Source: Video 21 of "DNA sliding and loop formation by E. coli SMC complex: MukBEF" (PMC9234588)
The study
The author uses purified proteins, not living cells, and TIRF microscopy to watch single DNA molecules interact with MukB, with or without its partners MukE and MukF and ATP. In one assay, λDNA is tethered by both ends to a PEG-coated coverslip. In the other, His-tagged MukB is held on the surface by an antibody and DNA (λDNA or a 44 kb plasmid) is captured from solution.

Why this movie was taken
The caption gives only the video number and the main text does not cite it, so the assay, DNA type, proteins, buffer and flow are not known for certain. The look of the frames suggests DNA on a surface with immobilized MukB, but this is a guess. Single grey panel, probably DNA stained with Sytox orange (bright = DNA); no protein channel is shown. The printed clock runs from 0.0 to 204.9 s over 309 frames, about 0.67 s apart. Scale bar 2 µm.

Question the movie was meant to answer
What do the DNA molecules do over time: do their shape, position, brightness or number change, and how?

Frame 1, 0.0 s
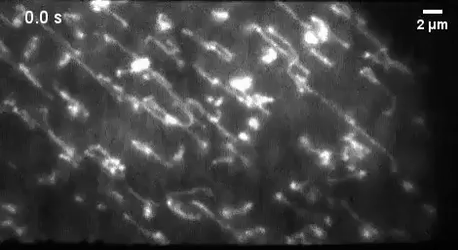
The system is purified DNA interacting with MukB, the SMC protein that helps organize the *E. coli* chromosome. From other work, MukB forms a dimer with long coiled-coil arms, a hinge where the two subunits join, and ATPase heads linked by the kleisin MukF; MukE binds MukF and restrains the ATPase until DNA is present (PMC5812716). MukB alone can condense DNA in vitro (PMC8934648), while ATP and the partners govern the complex's full cycle. Here MukB is probably fixed to the glass and holding DNA, but neither protein nor ATP can be seen. The movie tests whether the DNA stays put, slides, compacts, spreads or detaches.

At the start, many DNA molecules are already on or near the surface in mixed states. Many lie extended along one shared diagonal, which suggests that flow stretched them between attachment points; whether flow continues is unknown. Some run as paired strands or hairpin-like bends, as expected for a circular plasmid or a linear molecule folded back on itself. Beaded strands and intense clumps show DNA packed locally, either one molecule condensed or several gathered together. MukB bridging could produce this, but so could slack, coiled DNA or aggregation before filming, so one frame cannot show active compaction.

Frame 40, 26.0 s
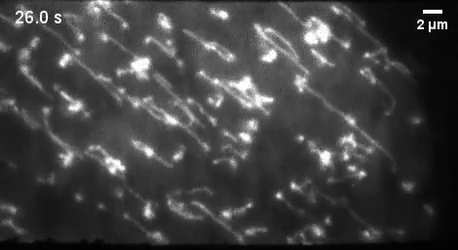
Most of the DNA stays held at fixed points while the free segments between them fluctuate thermally, so this interval shows local failures rather than general compaction or release. The clearest event is the loss of a small loop between a pair of parallel strands and a dense DNA cluster. The loop persists until about 15 s and is gone by 16 s, within one frame interval, after which the strand runs nearly straight to the cluster's edge and stays that way. This abrupt change suggests that one contact let go, letting slack DNA straighten or retract into the cluster. A MukB–DNA contact could have released, but surface unsticking or a light-induced break would look similar.

A thin beaded strand among the central clumps fails differently. It is continuous until about 24 s, then its middle disappears and DNA stays on both sides, one piece ending on a bead and the other drawn toward a bright clump. That fits a broken strand or an opened junction between two molecules better than release of one end.

The long thread on the looped cluster's other side keeps its length and bends only slightly, so the cluster is not visibly reeling it in.

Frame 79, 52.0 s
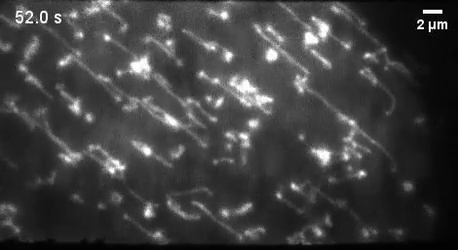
The DNA again changes by an apparent local release while most of its anchors hold. In the paired, hairpin-like strand above the long thread, the second arm runs beside its partner for about 5 µm until about 39 s. It then shortens in steps: by 41 s it has lost roughly 1.5 µm of its reach, it changes little until 44 s, and at about 44.7 s it draws back again to a loop about 2 µm long that lasts to 52 s, while the partner strand stays extended. Fast steps separated by a pause fit one contact giving way, the freed end being held briefly by another, and the stretched DNA recoiling by its own elasticity. A motor reeling DNA in would more likely shorten it steadily, although a motor that moves in bursts is not excluded by length alone. The contact could have been MukB–DNA or nonspecific sticking; a strand break is also possible.

The long thread keeps its length and the large clusters mainly fluctuate in outline, so there is still no general compaction.

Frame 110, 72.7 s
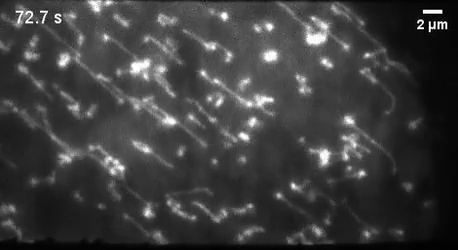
Several stretched DNAs now give way in succession, so tension is being lost as contacts release or strands break. The surviving arm of the former hairpin goes first: by 54–55 s its upper part has parted from the short loop left behind. The rest shortens toward its lower anchor, becomes a compact spot by 59 s, and is gone by 63 s, so it probably detached or moved out of the illuminated layer. The long diagonal at the bottom loses its lowest stretch at about 56 s and shortens again near 67 s, leaving an upper part with a loose lower end.

A short strand beside the long thread collapses to a spot between 68 and 69 s. The long thread itself stays taut until 72.1 s and is gone one frame later, at 72.7 s, leaving compact DNA at both former ends, the lower one rounder and brighter. Its continuation beyond that lower clump remains straight, so the clump sits on an anchor that kept the next segment under tension. A break with recoil explains this best, although release at one end is also possible.

The large central cluster loses much of its dense DNA, exposing an extended strand. Compaction here looks like elastic recoil after release. MukB unbinding, surface unsticking and dye-sensitized photodamage all remain possible causes; MukB-driven reeling is not shown.

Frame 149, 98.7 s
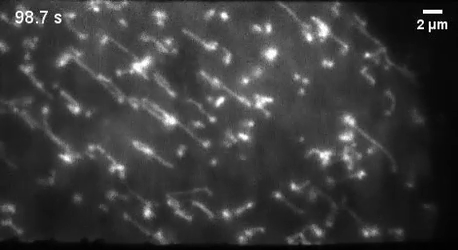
Tethers keep failing one at a time, and the freed DNA recoils toward whatever still holds it. Beside the dense upper-central cluster, the hairpin-like DNA keeps its thin lower end at 77 s, leaves a brief spot there at 78 s, and by 79 s has drawn up into a loose coil that stays short, so its lower part let go or broke. The longest diagonal strand loses its upper stretch abruptly between 89 and 90 s, leaving a dense cap where the remaining DNA is still anchored.

The curved strand at the right edge separates near its join with a denser DNA rod: the thin part coils from about 75 s, parts from the rod by 77 s, touches it again at 78 s and then stays apart, with its lower end still held. Because the gap opens at that join and closes once, two molecules losing contact fits at least as well as scission. Near the bottom, the loose end of the shortened diagonal swings against a neighbouring clump, making a V that opens and closes repeatedly, for example apart at 82 s and joined again by 88 s. This is thermal motion and overlap, not a lasting break.

A beaded, looped cluster at lower left loses one side of its loop at about 85–86 s. Many strands remain extended, and one free-looking end curls and straightens repeatedly. Steady MukB-driven reeling is still not evident.

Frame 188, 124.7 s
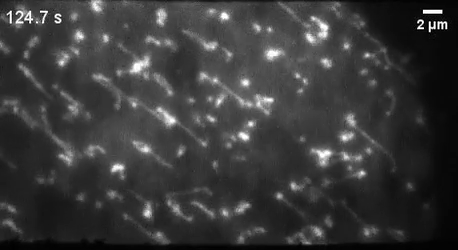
Stretched DNA continues to fail piece by piece, and more of these failures now leave DNA on both sides of the gap. A thin central strand stays whole until about 111 s and has parted by 112 s, leaving a spot at its upper end and a short piece at its lower end, which shrink to compact spots. The beaded strand at lower left likewise parts into two clumps at about 113 s. The long upper-left diagonal holds until 120 s, then separates from its upper clump by 121 s, leaving a denser end and a dangling side branch. Breakage with elastic recoil probably explains these best, with dye-sensitized photodamage a likely cause, since intercalating dyes often cause light-induced DNA breakage (PMC6868158), though a MukB bridge joining two molecules could also have opened.

Farther down that diagonal, a loop beside the taut strand draws into the dense mass by 112 s while the strand stays extended, suggesting local slack or contact loss. Several other tethers keep their length, arguing against general MukB-driven reeling.

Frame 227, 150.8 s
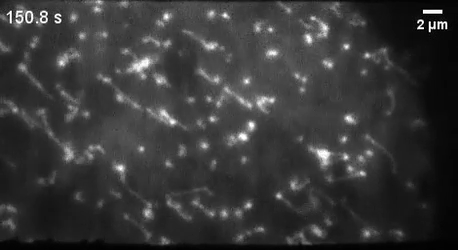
Breakage with recoil now dominates, leaving more compact DNA spots where tethers used to be. The long diagonal goes first: its lower stretch vanishes between 125 and 126 s, leaving a spot at the former lower anchor, while the dense mass on the strand above stays put. Around 131 s a short strand below it collapses to a short rod and a spot, one near each former end. The two remnants hold much less signal than the strand and its clump did, so most of that DNA probably left the illuminated layer rather than recoiling into them. Between 132 and 133 s the long tether at the right loses the stretch next to its upper clump, yet its lower part stays extended at full reach, so a contact partway along still holds it.

The central strand stays continuous until 140.8 s and has parted by 141.4 s. The lower piece keeps its upper end at one fixed point and remains mostly straight, so it too is pinned there and has not lost all its tension. A short neighbouring DNA, already present before the break, touches that point on and off, making an inverted V. DNA retained on both sides fits strand scission, probably photodamage, better than simple MukB unbinding, although an opened junction between molecules is possible.

At lower left, a thin strand briefly seems to link two clumps; this could be unfolded slack or overlap. Several other tethers keep their length, so general reeling remains unsupported.

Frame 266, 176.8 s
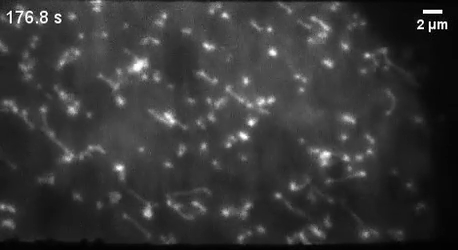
Tension keeps being lost, often by failure within a tether, leaving shorter, more coiled DNA. The remaining long diagonal still spans its two dense parts at 160.8 s, but its middle is missing by 161.5 s. Its upper piece has drawn up to a dense end and later bends loosely, while the lower mass stays anchored. DNA kept on both sides favors scission, probably photodamage, though an opened MukB junction between two molecules would look the same. The right-hand strand also parts in its middle, at about 162.5 s: most recoils to the upper anchor, while a faint piece stays at the lower anchor and shortens to a dim spot by 171 s.

The far-left strand fails in two steps. Its lowest stretch goes at about 168 s, leaving a faint spot at the far end and the rest still taut down to a bead. At about 174 s that remaining stretch collapses to the upper anchor and the bead is left in place. The DNA was therefore held in series by several contacts, each tensioned segment failing on its own. The upper-central strand shrinks to its lower clump in one step at 173 s, which fits either a lost contact or a break.

Near the bottom, gaps between the looped DNA and the neighbouring clump appear and close during the interval, so separation there late on is not a clear new break. Several neighbors remain extended, so general MukB-driven reeling is still unsupported.

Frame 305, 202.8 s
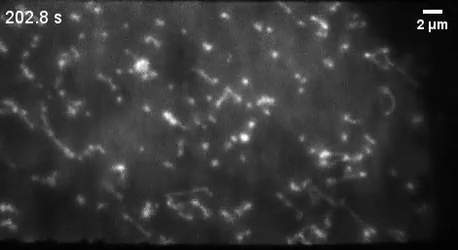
The DNA continues to lose tension tether by tether, now at fewer sites because few long strands are left. A thin strand feeding a clump near the bottom is still whole at about 181 s, is broken by 182 s, and leaves the clump and a short piece above it that then coils. The dense mass left on the former long diagonal carries a tail toward its upper anchor until about 184 s. By 185.5 s the tail is gone, leaving a spot at its far end and a compact rod still held in place. DNA on both sides again fits scission with recoil, probably photodamage.

The central inverted V persists, with its apex at the same place while its arms bend, as partly slack DNA would under thermal motion. A short lower-right strand is anchored at its upper end, and its far part curls, fades and reappears from frame to frame between 199 and 203 s. That behaviour fits a loose part moving near the edge of the illuminated layer rather than a new break.

Several tethers, including the left-hand strand and the lower-right diagonal, remain extended. MukB may be holding the compact remnants, but active MukB-driven compaction is not shown.

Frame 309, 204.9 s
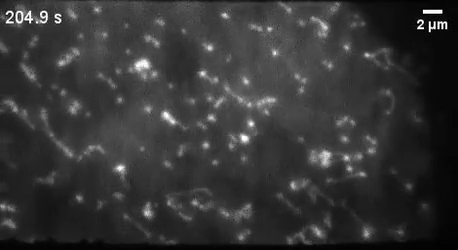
The DNA only fluctuates over these last two seconds, with no clear new release or break. Thermal motion bends slack DNA while its attachments hold: the arm of the central inverted V swings down and lines up with the neighbouring cluster by 204.2 s, which may be contact or just overlap. The V's apex and other arm stay in place. The clump at upper left changes between a loose coil and a short rod, and the large cluster at lower right spreads slightly, as flexible coils do.

The short lower-right strand looks interrupted near its far part at 203.5 s but is continuous again at 204.2 s. A brief gap can therefore come from DNA bending out of the thin illuminated layer or from two molecules overlapping, so only separations that last should be read as failures.

Many remnants stay anchored and some tethers remain extended to the end. Whether MukB or nonspecific sticking holds them cannot be told from DNA signal alone.

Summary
Purified DNA is held at several points, probably by MukB on the glass, and stretched segments between contacts store elastic tension. When a contact lets go or a strand breaks, the DNA recoils toward its remaining anchors. At 0.0 s many molecules are extended along one diagonal, alongside clumps that are already dense. Until 52.0 s most stay put; the main changes are a loop lost at 15–16 s, a central strand that parts at about 24 s, and a hairpin arm that recoils in steps at 39–45 s. Failures then multiply: the long thread disappears between 72.1 and 72.7 s, leaving compact DNA at both former ends; another central strand parts at 111–112 s; and the longest diagonal fails piecemeal at about 90, 121, 126, 161 and 185 s. By 204.9 s short coils and spots dominate, though some tethers persist. Lasting gaps with DNA on both sides probably reflect scission, perhaps by dye-sensitized photodamage; losses toward one end also fit contact release. Gradual, MukB-driven reeling was not seen.

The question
The movie answers the descriptive question clearly but the mechanism only partly. The DNA changes from mostly extended strands to mostly compact, anchored remnants (compare 0.0, 124.7 and 204.9 s). The traced length of DNA holds steady until about 44 s, then falls to about half by the end; general dimming explains part of that fall, but strands also visibly vanish in single frames. Anchors mostly hold position, so I saw no clear sliding. Some spots brighten as DNA recoils into them, as at 73 s, whereas other clusters lose DNA. Lasting separations at 112, 141 and 161 s favor breakage, while short-lived gaps, as in the bottom V and the lower-right strand, are only motion. MukB's part stays unknown because neither the protein nor a MukB-free control is shown. In video 19 of the same paper, a DNA loop attached at coloured spots, probably labelled MukB, lets go of two and recoils to the third between 45 and 60 s, with spots left on the glass. Release from MukB is therefore a real alternative for the one-ended losses.

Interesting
1. Failures begin by 16–24 s but become frequent only after about 50 s, and several survivors lie near the dimmer margins. Nicks may accumulate with light dose until both strands break. Moderate confidence: survival was not counted tether by tether. Varying laser power, dye and oxygen scavenging would test it.

2. Several tethers fail in steps and leave fixed remnants along their former paths: the longest diagonal, the right-hand tether and the far-left strand, whose two stretches go at about 168 and 174 s. One apparent strand probably had anchors in series. These could be MukB clusters, sticky glass, or junctions between molecules. Confidence is high for multiple anchors, low for MukB. Labelled MukB, a MukB-free surface and a salt wash would separate these.

3. DNA recoils toward upper anchors in some tethers and lower anchors in others, and a curved strand near the bottom persists throughout. Anchors, rather than strong flow, probably hold the extension, and slack DNA may survive longer or hide its breaks. Confidence is moderate for weak flow, low for slack protection. Switching flow on and off and measuring lifetime against extension would test both.

